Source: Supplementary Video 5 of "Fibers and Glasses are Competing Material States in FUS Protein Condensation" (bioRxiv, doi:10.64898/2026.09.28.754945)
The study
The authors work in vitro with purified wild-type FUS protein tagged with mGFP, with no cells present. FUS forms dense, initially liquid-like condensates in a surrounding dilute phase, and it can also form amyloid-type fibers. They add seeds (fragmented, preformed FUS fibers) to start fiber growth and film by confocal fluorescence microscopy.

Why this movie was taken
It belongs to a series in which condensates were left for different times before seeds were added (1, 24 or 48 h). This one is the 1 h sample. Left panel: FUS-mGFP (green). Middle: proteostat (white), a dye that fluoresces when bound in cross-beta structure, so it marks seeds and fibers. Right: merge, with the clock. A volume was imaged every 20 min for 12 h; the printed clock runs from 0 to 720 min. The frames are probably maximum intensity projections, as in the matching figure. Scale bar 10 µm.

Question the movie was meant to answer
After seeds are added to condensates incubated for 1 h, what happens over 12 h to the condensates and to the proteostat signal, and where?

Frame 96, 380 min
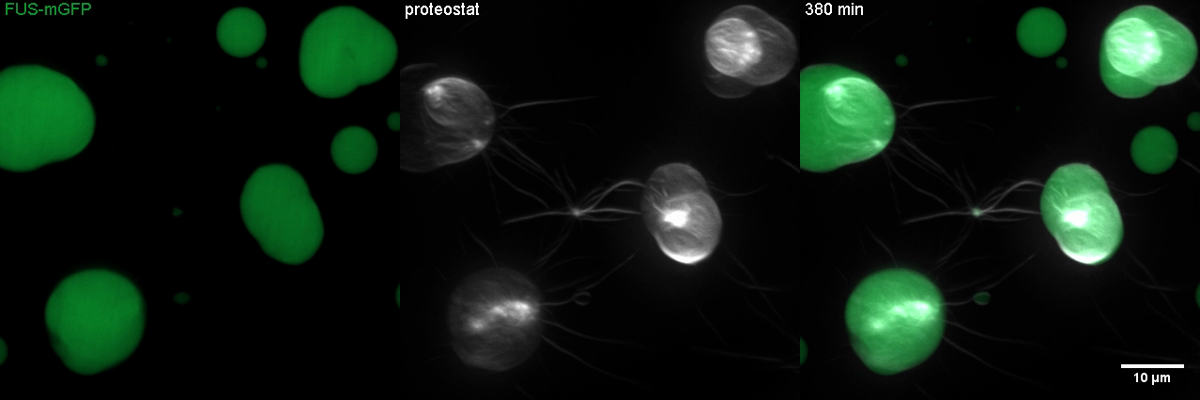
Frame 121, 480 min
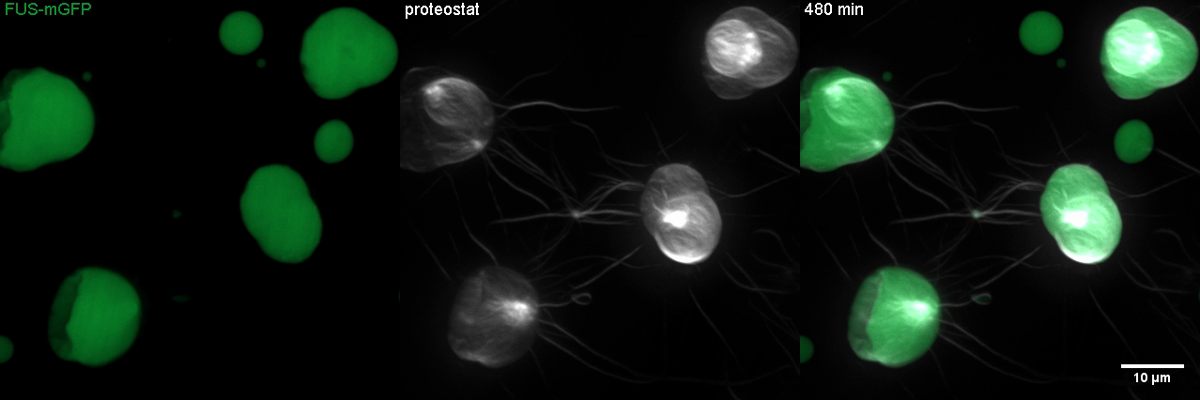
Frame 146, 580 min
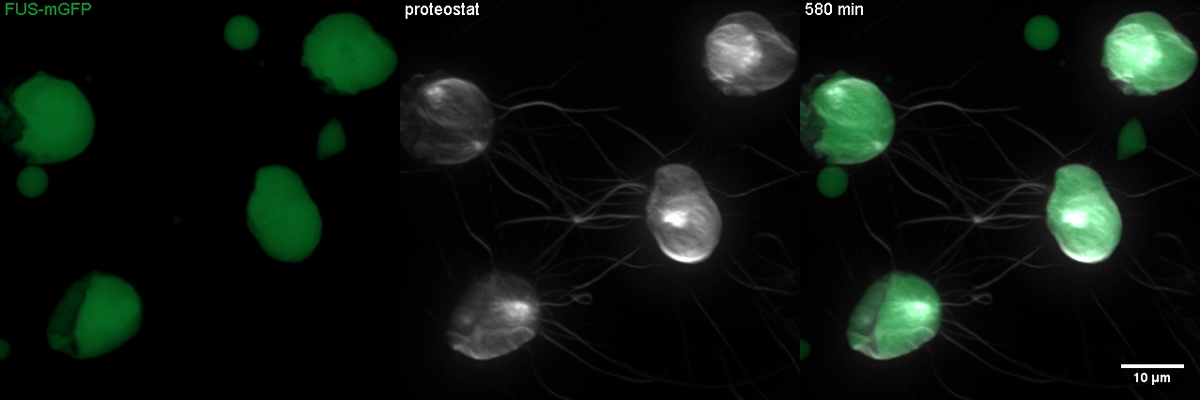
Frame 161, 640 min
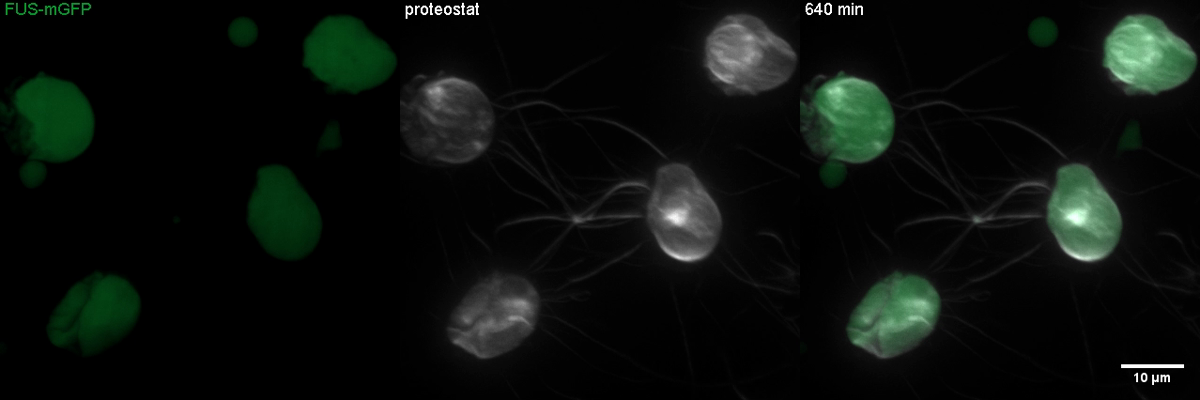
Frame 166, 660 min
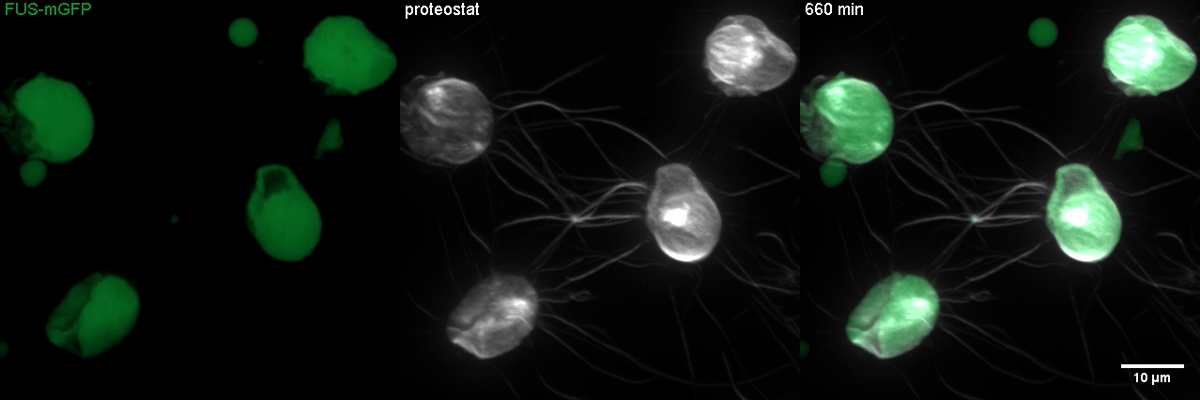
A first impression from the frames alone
Draining order: recently fused or fiber-poor dense phase empties first, and fiber-dense cores keep their liquid longest. Frames: the left condensate drains on the side added by fusion around 140 min. The upper one serrates and hollows in its later lobes. The central one hollows first in its fiber-poor lobe. The lower one drains on the flank farthest from its bright clump. This is unexpected if fibers simply eat the liquid around them, because regions with most fiber should then empty first. Inference: FUS liquid wets the fibers and is held or wicked into fine mesh, so consumption at fiber ends is paid from coarse-mesh regions. Alternatively, the dense cores are no longer liquid, or their fibers have stopped growing.

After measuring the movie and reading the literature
Fiber-poor lobes of fused FUS droplets empty first
In all four fiber-coated FUS droplets of this movie, the lobes or flanks with least fiber tended to empty before the part around the original fiber clump, but only one of the four passes a strict test on its own and the cause was not tested.

FUS condensates that carry seeds become coated and partly filled with fibers, fuse with neighbors, and lose protein as fibers grow outside. The first reader saw that they empty unevenly. In direction that holds in four of four condensates: pixels that later lost FUS-mGFP had less proteostat at 200-280 min than pixels that stayed filled (medians 11 versus 49, 39 versus 127, 50 versus 98, 32 versus 77; AUC 0.73-0.95). It survives changes of threshold and an earlier fiber map.

The tests that a mechanism needs, 3D voxels, FRAP inside seeded cores and two-color fusion, cannot be run on these projections. The controls I could run limit the claim. Rotating each fiber map within its condensate reproduces much of the correlation in three of four; only the left one, which is cut by the image edge, stands clear. Distance to the seed predicts as well as fiber in the lower condensate. Recent fusion is not a general rule, and one seed-bearing lobe also hollows at the end. The central hollow first seen at 660 min coincides with a jump in brightness of both channels, so its onset cannot be trusted.

Two of five other movies opened agree. In Supplementary Video 2 a fiber-caged condensate takes in a large droplet at 260 min. Within an hour the fiber-free cap shrinks from 1496 to 178 px while area inside the cage falls by 5%. Some of that may be rounding-up into depth. The cage empties later, and there fiber density hardly predicts order (rho 0.14-0.24). In Video 6 the large condensate hollows on the flank away from its two clumps (AUC 0.60-0.76), and a small second case agrees on few pixels; unseeded droplets stay filled in 11 of 11 there and 8 of 9 in Video 7.

What is seen is an order at lobe scale. The cause is untested. I favor, at about even odds, a liquid that retreats from its least supported boundary while fiber-lined regions stay pinned and full. The stronger claim, wicking into a fine fiber mesh, is not shown. Gelled cores, a shell that slows release, and plain geometry remain live.

The paper describes crumpled end states, and Fig. 1c shows a voided condensate at 740 min, but the order is not discussed; its model treats a condensate as a well-mixed sphere. I did not open the Fig. 3 or Extended Data images. The nearest work opened, oil droplets in agarose networks and rim fibrils on hnRNPA1 condensates, shares the physics or the setting but not this order.

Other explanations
These can coexist, so figures do not sum to 100.
1. Dense cores aged or gelled while newer lobes stayed liquid (about 40%). For: the paper infers glassy ageing after 400 min; late shapes are crumpled. Against as sole cause: all droplets formed together (inference); the Video 2 cage later empties. No mobility data inside seeded cores.
2. Older fiber shell slows release from its region (about 25%). For: shell thickens with time (Fig. 1c,d). Against: a joined liquid should even out unless the core is stiff (inference). Not excluded.
3. Geometry only: edges drain first and fiber lies centrally, or Video 2 cap simply rounds up (about 30% as the whole cause). For: rotation null is not beaten in 3 of 4; partial r 0.14 in 'lower'. Against: 'left', and asymmetric hollowing in Video 6.
4. Retained GFP is fiber, not dense phase (about 10%). For: late GFP-proteostat correlation within cores is 0.47-0.72 in three of four. Against: 'left' is 0.03; kept regions are smooth (GFP CV 0.075-0.13 versus proteostat 0.21-0.33).
5. Focus, gain or projection as the whole effect (under 5%): drained and kept regions share each frame. It does affect the 660 min onset.

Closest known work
Nearest opened: PMC10539382 (passages read): oil droplets in agarose networks, shape constrained by fibrils, abrupt redistribution between pores. Same: capillarity of a liquid in a fibrillar mesh. Differs: non-wetting oil that grows, not protein liquid consumed by its own fibers.
PMC10533390 (passages read): hnRNPA1 LCD fibrils start at the condensate rim and can grow from dilute-phase monomer or dissolving smaller droplets. Same: rim fibers and supply. Differs: no emptying order in the passages read.
PMC13308056 (abstract only): condensates wet and bundle microtubules. Differs: no drainage.
PMC11288893 (abstract only): beta-sheet at the surface of ageing FUS droplets. Differs: no seeds or emptying order.
That coarse pores empty before fine ones in a draining wetted porous medium is established knowledge, not searched for.
Left as new: only the lobe-scale order of emptying in seeded FUS condensates.

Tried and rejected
Recent fusion as the sole rule: rejected (lower flank, second central hollow). Fiber-dense cores always last: too strong. Pixel-by-pixel fiber effect: not established (rotation null, partial correlations, Video 2). Equal percentage loss of projected area in the fused body (22%) and a neighbor (24%) as proof of ordinary loss: dropped, because rounding-up also lowers projected area. Rapid 660 min emptying as proof of flow: dropped, coincides with the acquisition jump. First crop of Video 6 (AUC 0.51-0.66) missed the large condensate and is discarded; redone in a check.

